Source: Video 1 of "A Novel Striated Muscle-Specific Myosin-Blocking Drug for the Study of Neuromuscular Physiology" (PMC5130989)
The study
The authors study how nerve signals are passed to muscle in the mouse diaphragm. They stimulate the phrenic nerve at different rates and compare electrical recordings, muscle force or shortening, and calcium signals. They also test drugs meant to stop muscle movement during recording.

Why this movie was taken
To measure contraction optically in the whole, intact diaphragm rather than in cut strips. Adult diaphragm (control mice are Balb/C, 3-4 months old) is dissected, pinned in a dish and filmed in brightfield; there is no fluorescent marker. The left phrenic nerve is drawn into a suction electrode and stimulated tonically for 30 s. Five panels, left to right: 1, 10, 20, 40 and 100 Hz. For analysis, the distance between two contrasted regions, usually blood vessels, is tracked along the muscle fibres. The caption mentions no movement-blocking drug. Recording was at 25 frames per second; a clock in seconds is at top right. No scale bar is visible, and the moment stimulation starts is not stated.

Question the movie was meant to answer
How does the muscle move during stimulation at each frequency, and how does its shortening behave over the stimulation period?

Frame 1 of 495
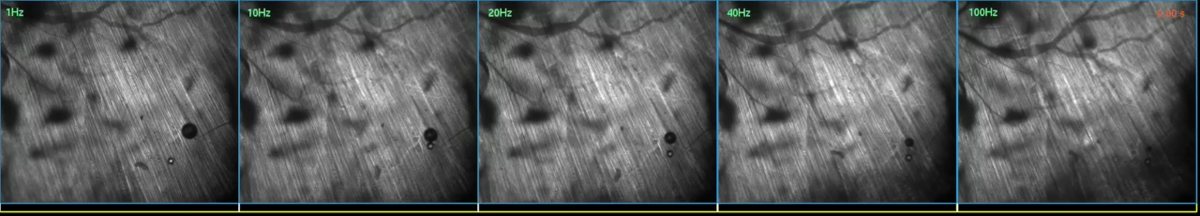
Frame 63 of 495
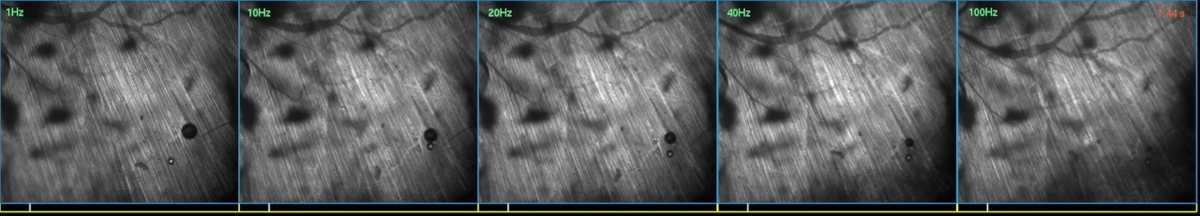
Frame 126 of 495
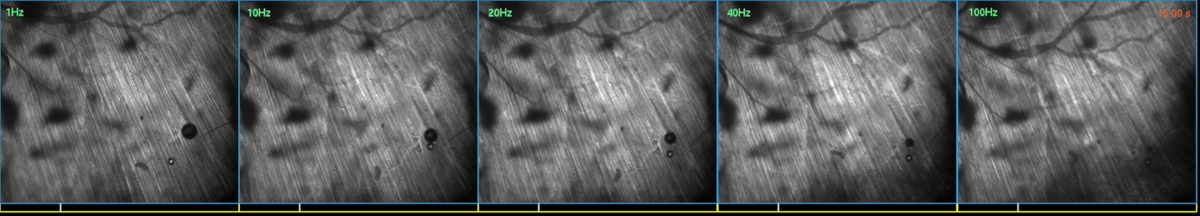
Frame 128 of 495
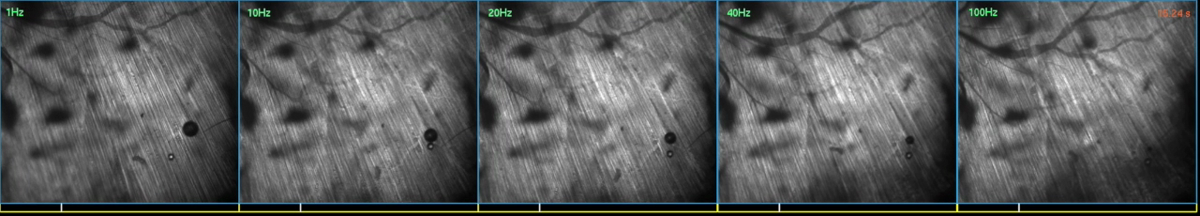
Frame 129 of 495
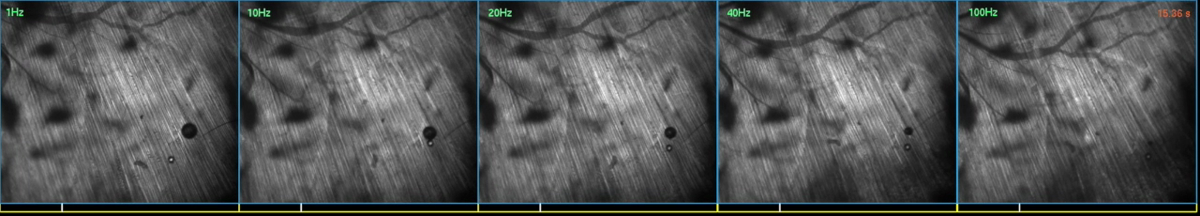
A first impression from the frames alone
A shrinking bubble suggests the trials ran in ascending order, with 100 Hz last. The dark bubble at nearly the same tissue site is largest at 1 Hz, smaller at 10, 20 and 40 Hz, and tiny or absent at 100 Hz. A small ring ends the 1 Hz trial beside the large bubble and begins the 10 Hz trial there. Inference: one bubble is dissolving or escaping, which orders the trials 1, 10, 20, 40, 100 Hz on one muscle. Rate is then confounded with accumulated activity and time in the dish, which could exaggerate the 100 Hz fade and lower its plateau.

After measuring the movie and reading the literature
Shrinking air bubble shows trials ran in order
An air bubble stuck to one mouse diaphragm gets smaller from the 1 Hz to the 100 Hz recording, which shows that this muscle was tested in rising order; the paper itself says it used an ascending series, and whether being last changed the 100 Hz result cannot be tested here.

Whether trial order altered the 100 Hz response cannot be tested here: there is no descending, randomised or repeated series. What can be tested is the order itself.

In Video 1 one round dark bubble sits on one diaphragm beside the same Y-shaped mark in 5 of 5 panels. Its starting diameter falls in 4 of 4 steps, from 16.3 px at 1 Hz through about 13.8, 12.6 and 9.5 px to about 5 px at 100 Hz. It is tiny at 100 Hz, not absent. A small ring docks against it late in the 1 Hz trial, is docked when 10 Hz begins, and keeps its spacing from each later trial to the next. The stricter edge fit shrinks within 5 of 5 trials. Other fits are flat at 1 Hz (ring touching) and 20 Hz, and 100 Hz slopes are unusable. Together these fix the order as 1, 10, 20, 40, 100 Hz in this muscle.

Video 3 has a second bubble, on a Vamp2-mutant diaphragm: 42.9, 38.4, 29.5, 27.4 px at 1, 5, 10, 20 Hz, falling in 3 of 3 steps. The wild-type row and Videos 2 and 4 have no bubble. So the visual evidence covers two preparations.

The authors already say so: they "chose to perform an ascending series". Fig. 5A shows the bubble and ring without comment.

In the passages read, the paper does not discuss that order and rate are confounded. One measurement suggests incomplete return: the resting distance from a vessel branch to three tissue marks is 5-7% shorter before 100 Hz than before 1 Hz (3 of 3 marks). At 10 and 20 Hz changes are within about 1.5%, and one mark lengthens. Residual contraction, tilt or a loosened pin could all do this. Fig. 5B normalises each trace to its own control, so it does not show there.

Order is unlikely to be the main cause of the 100 Hz fade. In separate recordings action potentials fall to about 50% within seconds at 100 Hz (Fig. 2), with stated 30-min rests, and the calcium peak at 100 Hz is not reduced (Fig. 6). Those series may also be ascending, so a modest contribution stays open. Using the bubble as a clock for rest times failed: estimates were noisy and depend on dissolved gas.

The nearest opened outside paper randomised frequency order in rat muscle, with 5-min rests, to limit fatigue and potentiation. The finding is real but ordinary: it confirms a disclosed ascending protocol and adds a caution when comparing peaks or plateaus across rates.

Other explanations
Different bubbles in unrelated trials: likelihood 0.02. Against: same tissue mark in 5 of 5 panels, ring spacing carried across trials, same vessels.
Focus, magnification or brightness artefact: 0.02 as main cause. For: lower-right darkening, noisy 100 Hz panel, some size steps when the muscle contracts. Against: fixed dirt stays within 1-2 px (P-chain and), the ring looks unchanged by eye, and the change is threefold.
Descending order with a growing bubble: 0.01. Against: within-trial shrinkage, ring docking sequence, and the text.
Fade caused by the rate itself through transmission failure: about 0.9 as main cause of the 100 Hz fade; compatible with ascending order (Figs 2, 6). Not tested by this movie.
For the shorter resting segment: tilt of the tissue or loosening of a pin rather than residual contraction; 0.4, not separable in one view.

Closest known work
PMC5130989 (opened, source, nearest): same recordings and states the ascending series; does not discuss order as a confound in the passages read.
PMC7360560 (opened, methods passages): rat gastrocnemius force-frequency; the order of 20-100 Hz tests was randomised, with 5-min recovery to minimise fatigue and potentiation. Same concern and the usual remedy; differs in species, 200 ms trains, and force rather than shortening.
PMC6418105 (abstract only): mouse diaphragm fibres before and after fatigue; no order inference.
PMC8014917 (abstract only): stability of nanobubbles; no link to muscle.
Left as new: only the visual confirmation of order in two preparations and the 5-7% shorter starting segment before 100 Hz in one muscle.

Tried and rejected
Blurred-disc fits diverged and were discarded. Ring outer-diameter profiles were contaminated, so its constant size is by eye only. A first reading that resting muscle lengthened was wrong: the reference patches were fixed optical dirt, which stays still during the 40 Hz contraction while vessels and bubble move. Chain tracking drifted onto that dirt and was replaced by local matching with five templates. The Y-mark template taken from the 100 Hz panel mismatched elsewhere; medians over templates were used. Baseline brightness as an order marker for Videos 2-4 was not monotonic, apart from a small fall in the Video 3 wild-type row (43.8 to 41.3) that is too weak to use and opposite to the mutant row's rise.

